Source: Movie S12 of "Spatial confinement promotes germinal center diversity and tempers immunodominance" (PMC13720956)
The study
Germinal centers (GCs) are clusters of motile, proliferating B cells in lymph node follicles. The authors immunize mice with or without defects in the Gα13 signalling pathway and study where GC B cells go and how their clones evolve.

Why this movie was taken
It is one of several live two-photon recordings of explanted popliteal lymph nodes, here from an immunized Arhgef1-/- mouse (Arhgef1 acts downstream of Gα13); Arhgef1+/- nodes are the controls. Tamoxifen-activated Aicda-CreERT2 switches on Confetti reporters mainly in GC B cells. According to the legend, RFP is red, YFP green, GFP cyan and CFP blue, with second harmonic signal also in blue; in these frames the fibrous edge signal looks cyan. Macrophages autofluoresce in several channels. White dashed lines mark initial GC regions. Gray spheres and trailing lines (past 350 s) mark RFP cells tracked outside or near GC borders; low-displacement cells were not tracked. Yellow is the authors' highlight on selected tracks. Single view of a 65 µm stack, one stack every 38 s for 45 min; clock in min:sec; scale bar 50 µm.

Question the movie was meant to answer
How do labelled cells outside and near the GCs move in a node lacking Arhgef1, and where do they go relative to the GC borders?

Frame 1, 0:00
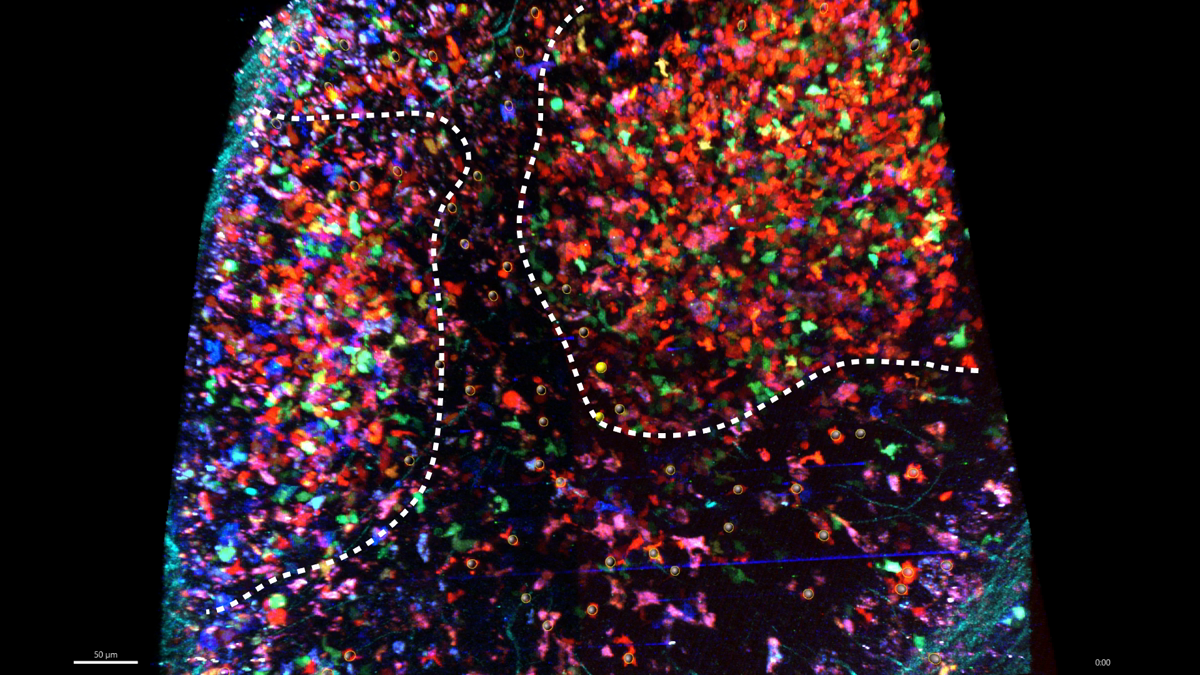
This explanted popliteal node holds two germinal centers, where B cells proliferate, mutate their antibody genes and compete for T-cell help. Aicda-driven Cre makes each labelled B cell choose a Confetti protein that its daughters inherit, so colour follows lineage, though unrelated clones can share one. One GC is packed with RFP cells among fewer YFP cells, which could reflect expansion of one or a few RFP clones or biased recombination. The other, beside the collagen-rich capsule, is more mixed.

In other work, S1P, scarce in the GC and more abundant outside, acts through S1PR2, Gα13 and Arhgef1 to activate Rho, restraining migration and helping confine GC B cells. This node lacks Arhgef1, so the test is whether cells wander out, move between GCs or return.

At time zero both GCs remain recognizable dense clusters, so losing Arhgef1 has not abolished clustering. Yet RFP cells already lie scattered in the corridor between them and in the sparse tissue beyond, which probably contains many unlabelled cells. Irregular cells bright in several channels there are probably macrophages. Two highlighted cells sit at the RFP-rich GC's margin. A still cannot show whether outlying cells left a GC, and the tracks favour motile cells.

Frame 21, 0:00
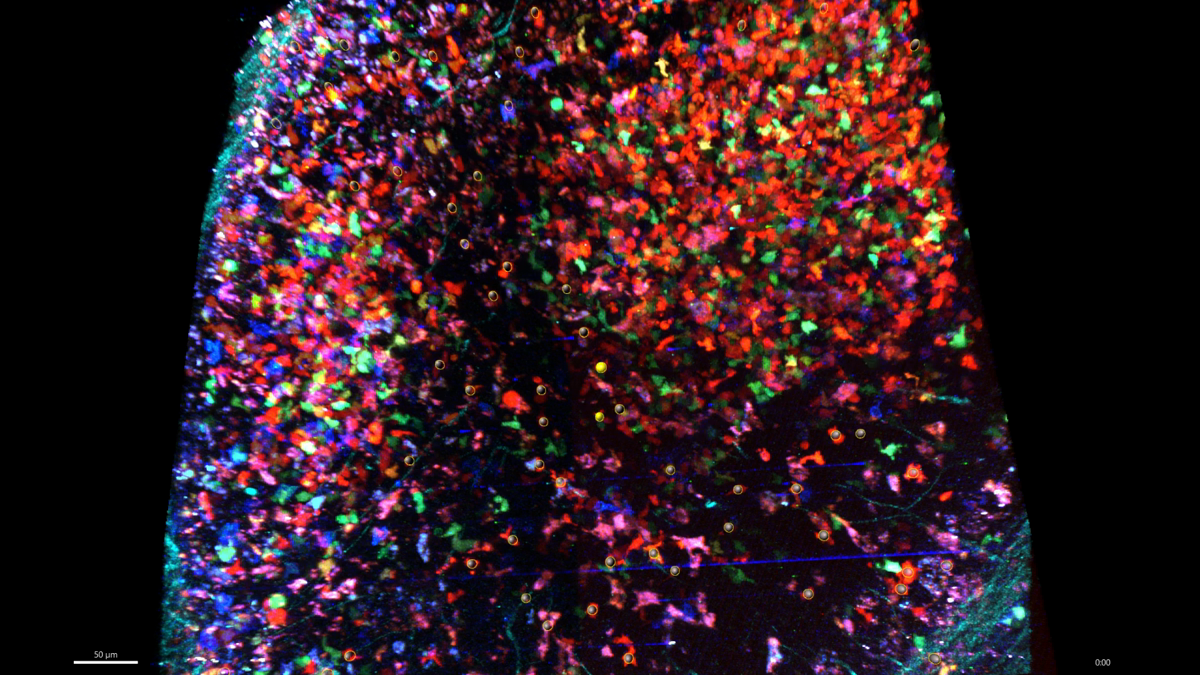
No biological time has passed: the clock still reads 0:00 and every cell holds its place. Only the authors' border lines have gone, so nothing yet bears on whether cells lacking Arhgef1 leave.

Without the lines, the labelled cells themselves show how distinct each GC is. The RFP-rich GC ends fairly abruptly along its lower side, but toward the corridor its labelled cells become sparser and dimmer over several cell widths, and the two highlighted cells sit in this thinner fringe. The capsule-side GC has an even less distinct upper limit, with small labelled cells continuing past where the line was drawn. Such loose edges could reflect weak confinement, but also a normal GC margin, unlabelled mantle B cells mixed in, or overlap of cells through the 65 µm depth. A short move across a drawn border will therefore be weaker evidence of exit than sustained travel into the sparse tissue or the other GC.

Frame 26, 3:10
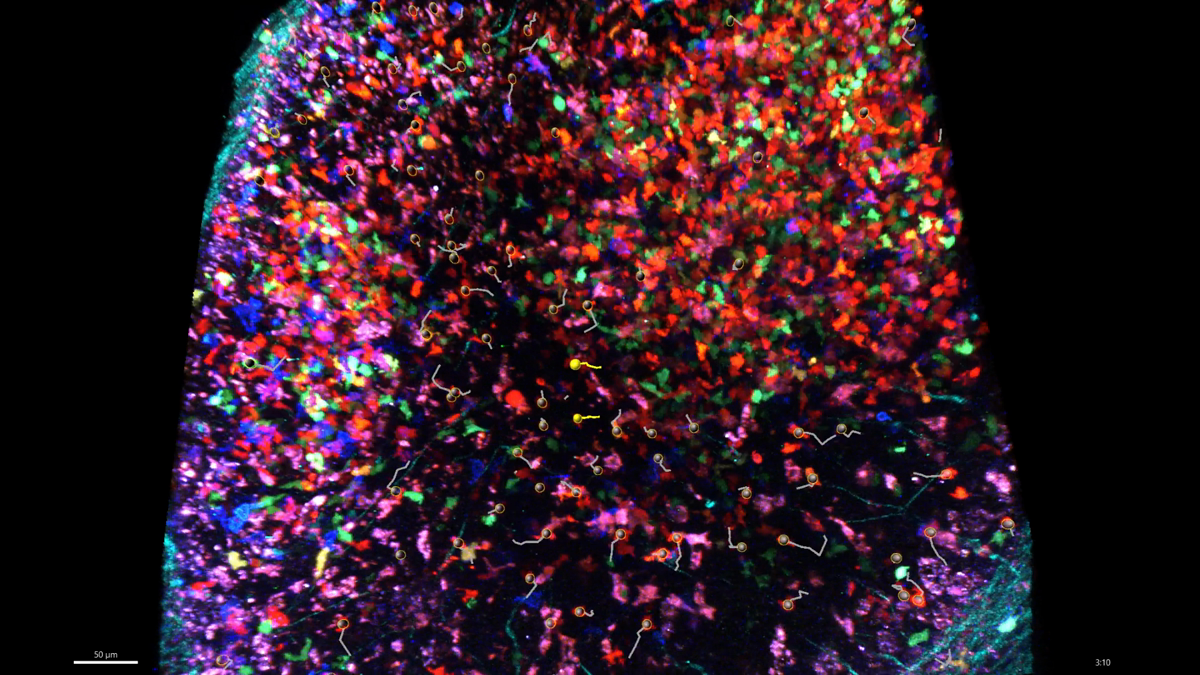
The RFP cells outside the GCs are actively crawling. Both highlighted cells leave the RFP-rich GC's fringe for the corridor, netting about 15-20 µm toward the capsule-side GC. They slow midway and then advance again, at about 5-6 µm/min overall. A large RFP cell nearby and the fibres barely shift, so tissue drift is an unlikely cause.

This could be the first outward travel, though both cells began in the fringe and have not reached the other GC. Elsewhere in the corridor and sparse tissue, tracks point in many directions and some turn sharply. That fits amoeboid searching better than a shared outward stream, though local chemokine cues could steer individual cells.

Without Arhgef1, S1PR2-Gα13 signalling should activate Rho less and so restrain these cells less, but crawling and turning are also normal B-cell behaviours, so the control is needed. Both GCs stay dense, so any loss of confinement is not rapid dispersal.

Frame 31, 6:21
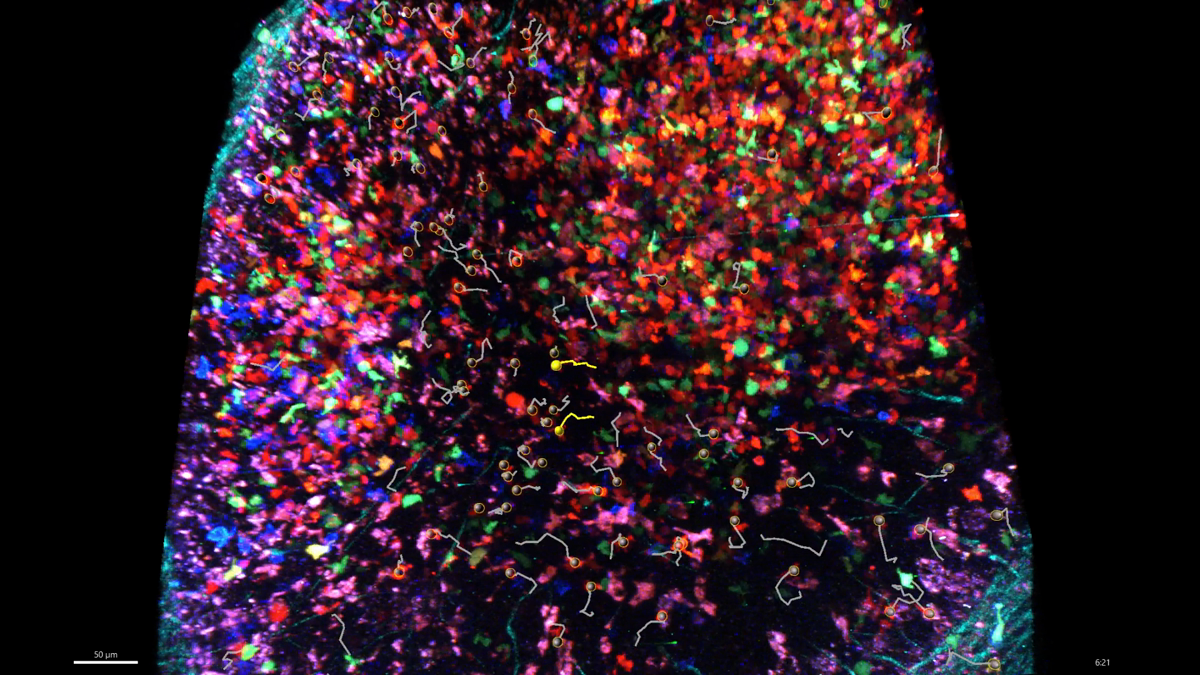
Cells lacking Arhgef1 keep searching the corridor in a stop-and-go fashion, and the highlighted pair now behave differently. The upper cell stalls for a little over a minute, then moves off again and covers about 16 µm in two minutes toward the capsule-side GC. The lower cell creeps on without a long stall, then bends toward the sparse tissue. Each has netted about 34 µm since the start, but neither has reached the other GC. The large RFP cell beside them still holds its place, so these are cell movements.

Because neighbours pause and turn independently, a single strong cue shared by both seems unlikely. Pauses may reflect repolarization or brief contacts with unlabelled cells or stroma. In the sparse tissue, one RFP cell travels away from the capsule-side GC while others loop back on themselves. Near that GC's margin, another circles almost in place.

This strengthens the case for wandering outside the GCs, but not for directed traffic between them. Both GCs stay densely populated.

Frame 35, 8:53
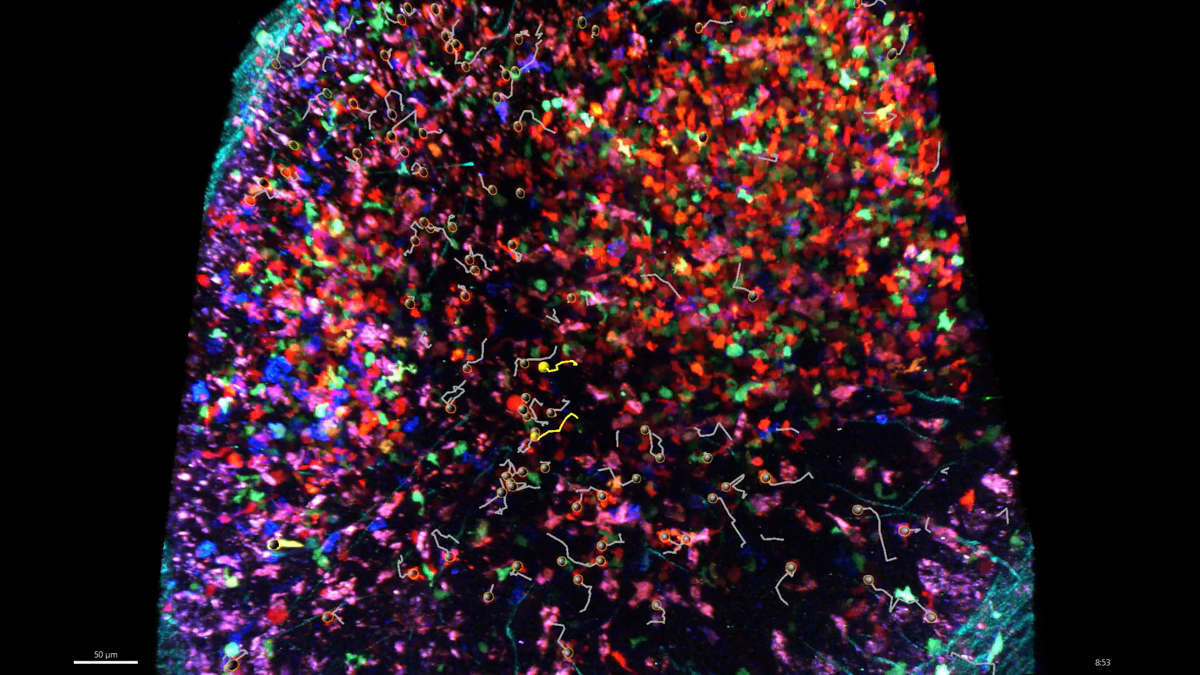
Cells lacking Arhgef1 keep working across the corridor at uneven speeds. The lower highlighted cell advances fastest early, then slows beside the large, stationary RFP cell after netting about 19 µm. The upper cell makes only short, hesitant gains, about 9 µm. Since the first half-minute they have netted roughly 48 and 41 µm, yet neither has reached the capsule-side GC's dense area.

Several tracked RFP neighbours also close in around that large cell, mostly from the RFP-rich side, while others draw together just below it. My earlier doubt about a shared cue now needs softening: independent pauses can coexist with a weak local bias, perhaps from chemokine or stromal paths, though chance or overlap in depth could produce the grouping.

In the sparse tissue, some cells instead crawl back toward the corridor. Traffic is therefore not simply outward, and both GCs remain dense.

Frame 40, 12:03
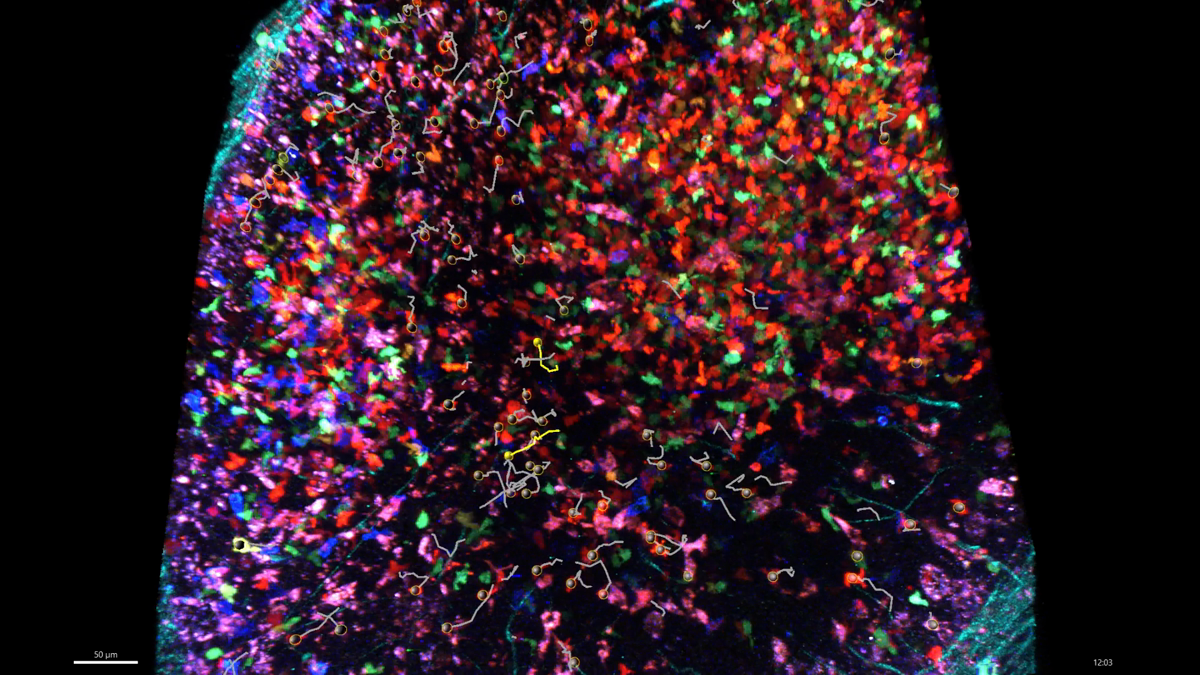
The two highlighted RFP cells have now parted ways, which argues against a sustained cue drawing both across the corridor. The lower cell moves away from the large stationary RFP cell and crawls about 26 µm toward the lower flank of the capsule-side GC, covering most of that in the first two minutes before slowing. The upper cell stays almost still for over a minute, then turns roughly at right angles and runs about 18 µm along the corridor. Such a pause followed by a sharp turn fits repolarization, with a new leading edge chosen, though a local chemokine or stromal guide could set the new direction.

Around the large cell, some tracked neighbours spread out again, one toward the capsule-side GC. The large cell itself loses its smooth round outline, and a second bright, untracked RFP cell appears some 25 µm below it within one stack, probably coming in from another depth. Whether the large cell draws others therefore stays open. Below the corridor, other RFP cells crawl away into sparser tissue.

Without Arhgef1, these cells can evidently roam outside the GCs, but neither highlighted cell has entered the other GC's dense area, and both GCs persist.

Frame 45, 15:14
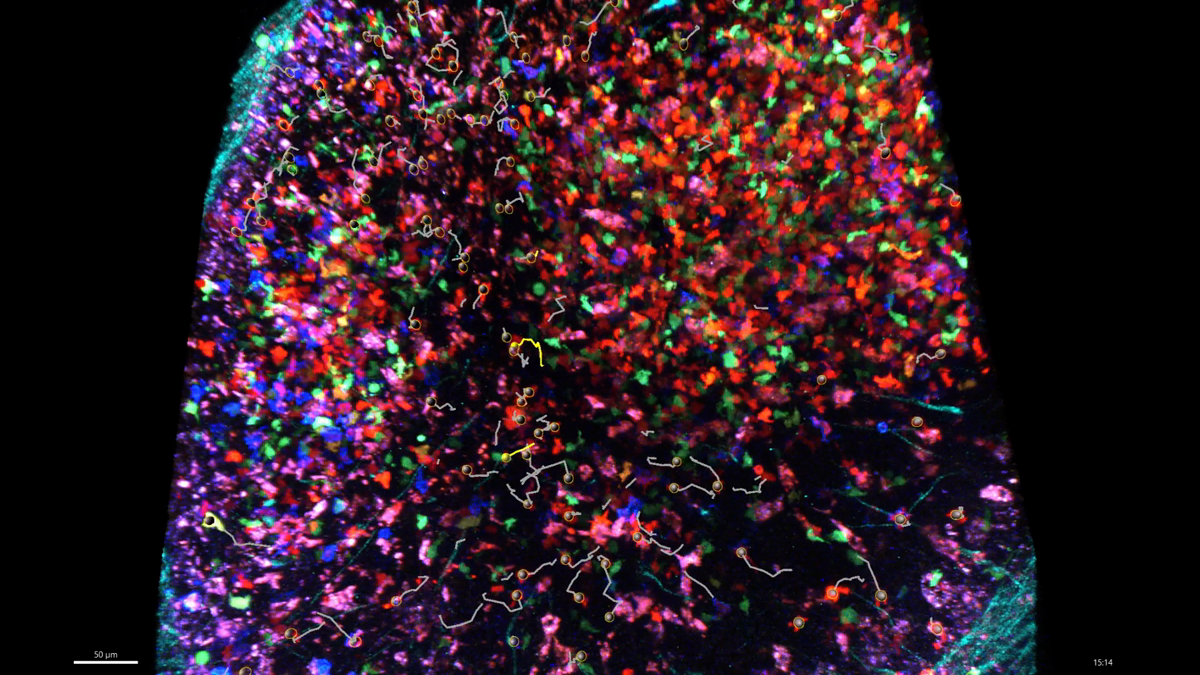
The two highlighted RFP cells have swapped roles: the one that ran along the corridor pauses about half a minute, then turns roughly at right angles again and nets about 18 µm toward the capsule-side GC. The lower one, which had been advancing, barely moves for the full three minutes. Such switching fits each cell repolarizing on its own timing, though local stromal guides or contacts with unlabelled cells could also stall or redirect them. Neither has entered the other GC.

The bright RFP cell below the large stationary one crawls about 20 µm up to it by about 14 minutes, and together they form one irregular RFP cluster. This revives a local attraction or adhesion there, although overlap in depth could mimic contact.

In the sparse tissue, one cell crawls steadily outward about 36 µm, while another heads back toward the corridor in bursts. So cells lacking Arhgef1 can still polarize and crawl fast, and their opposing routes again fit exploration better than one-way exit.

A third cell is newly highlighted at the RFP-rich GC's corridor-side fringe. Its track has only just begun, so it does not yet show departure. Both GCs remain dense.

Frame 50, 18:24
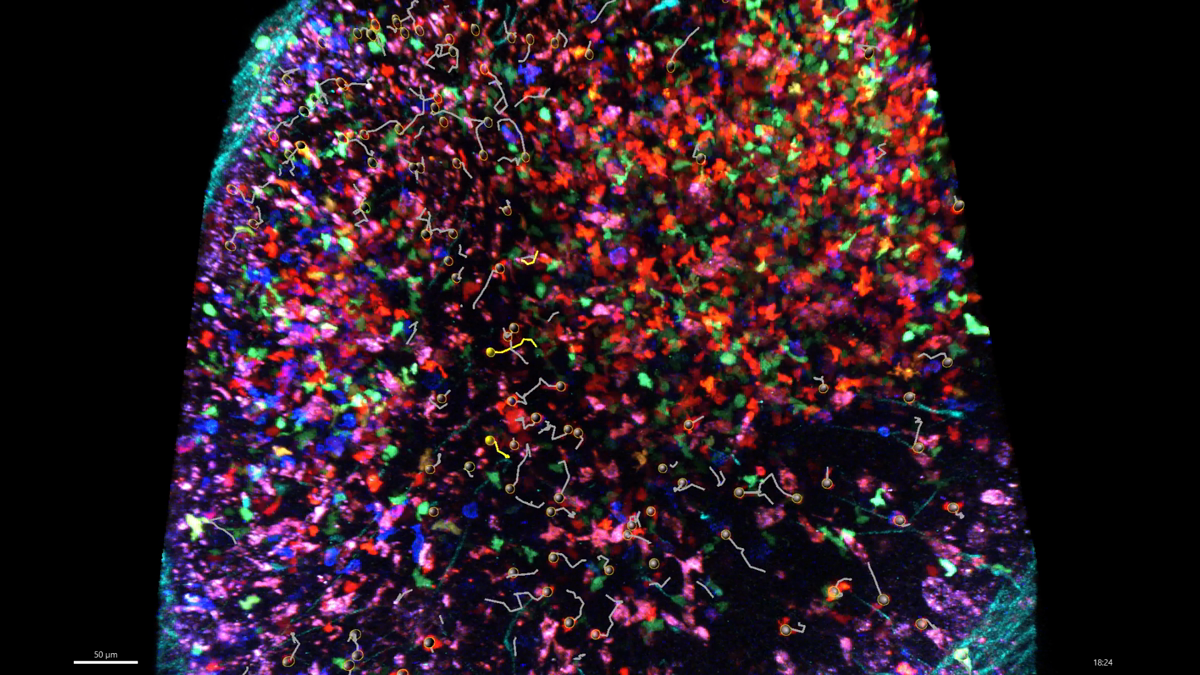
The two highlighted RFP cells both head for the capsule-side GC, but with different gaits. The upper cell keeps creeping along its earlier course at about 6 µm/min and nets roughly 19 µm. The lower one barely moves for over a minute, then turns onto a diagonal and nets about 18 µm, nearly all in the last two minutes, so each probably repolarizes for itself. This renewed convergence keeps a weak local bias possible, such as chemokine or stromal guidance, though chance could produce it. Both remain in the corridor.

Other cells oppose a one-way flow. A corridor cell beside the RFP cluster runs about 27 µm back toward the RFP-rich GC's fringe, in two bursts separated by a pause. In the sparse tissue, one cell moves about 20 µm toward that GC, while another that had travelled far now nearly halts.

The third highlighted cell only shuffles in the fringe, so it has not departed. Inside the RFP-rich GC, cells change shape and rearrange while the cluster stays dense. Losing Arhgef1 thus leaves clustering and roaming side by side, without yet showing transfer between GCs.

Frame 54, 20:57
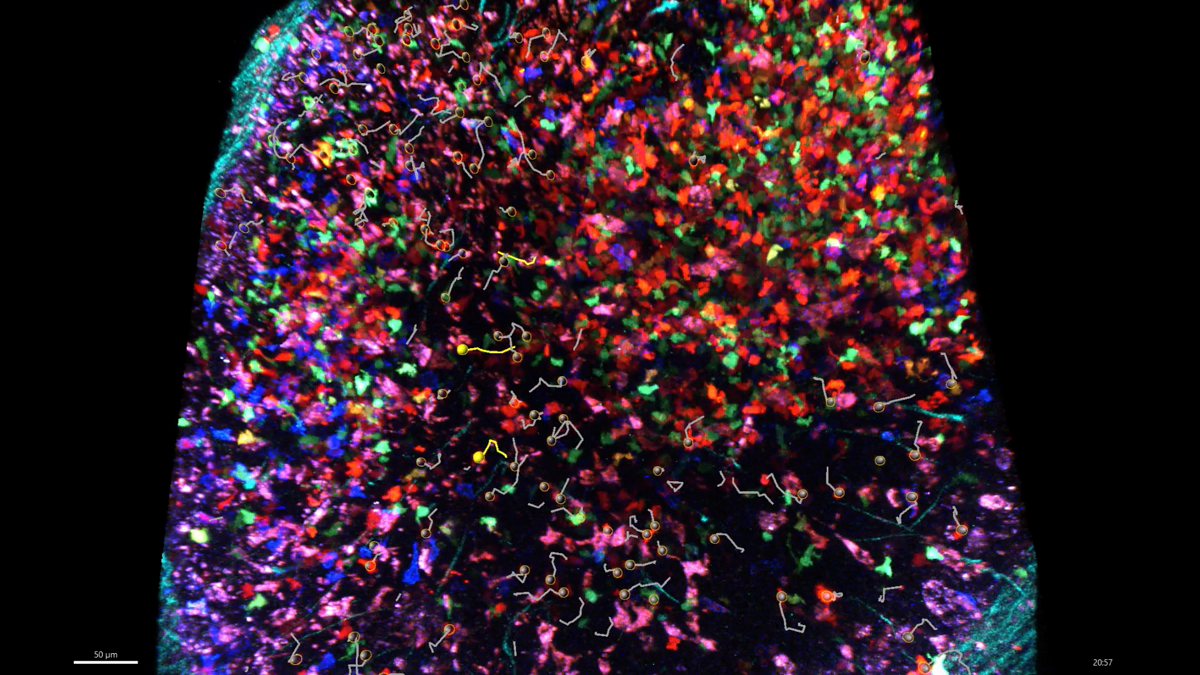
Outward travel from the RFP-rich GC now shows more clearly. The third highlighted cell, which had only shuffled in the fringe, crosses that GC's initial border in projection and extends its track about 18 µm into the corridor, about half of it in one burst within 38 s. At that GC's lower margin, several RFP cells edge roughly 11-17 µm into sparse tissue, and another runs about 25 µm along the border beside a collagen fibre. Weaker restraint without Arhgef1 would fit this, but margin cells were chosen for tracking and ordinary motility could also do it.

The convergence of the first two cells does not last. The upper one keeps a persistent, probably polarized course, netting about 22 µm and ending some 15 µm short of the capsule-side GC's initial border, whereas the lower turns sharply toward the sparse tissue, covers about 15 µm, and stalls. A shared pull therefore looks less likely than individual repolarization.

Traffic still runs both ways: one cell in the sparse tissue moves about 27 µm back toward the RFP-rich GC. Both GCs stay dense, and no highlighted cell has clearly entered the other.

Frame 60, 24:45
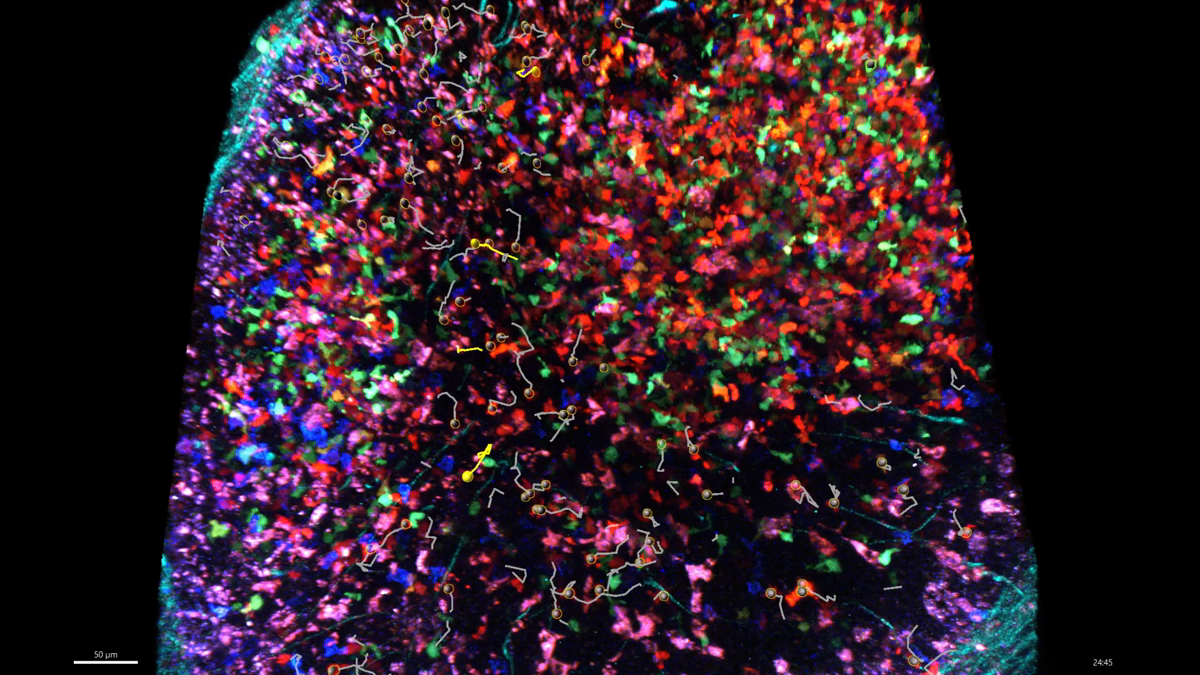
The highlighted RFP cells again move on separate schedules. The lower one first backtracks about 15 µm, then repolarizes and runs about 32 µm in little over a minute, more than 20 µm of it within 38 s, away from the RFP-rich GC and toward the lower flank of the capsule-side GC. The upper one, whose course I had called persistent, almost stops about 12 µm short of the capsule-side GC's initial border; its marker then disappears while its trail remains. It may have moved out of the imaged depth or become untrackable, so this is not evidence of entry into the other GC.

The third cell travels about 20 µm farther into the corridor. That turns its earlier burst into sustained travel from the fringe, the clearest sign yet of weak confinement, though the control is still needed. Meanwhile another RFP cell crawls roughly 40 µm the opposite way, from below the capsule-side GC toward the corridor, so no one-way cue dominates. A fourth cell, newly highlighted near the corridor's upper end, has only a short track. Both GCs remain dense.

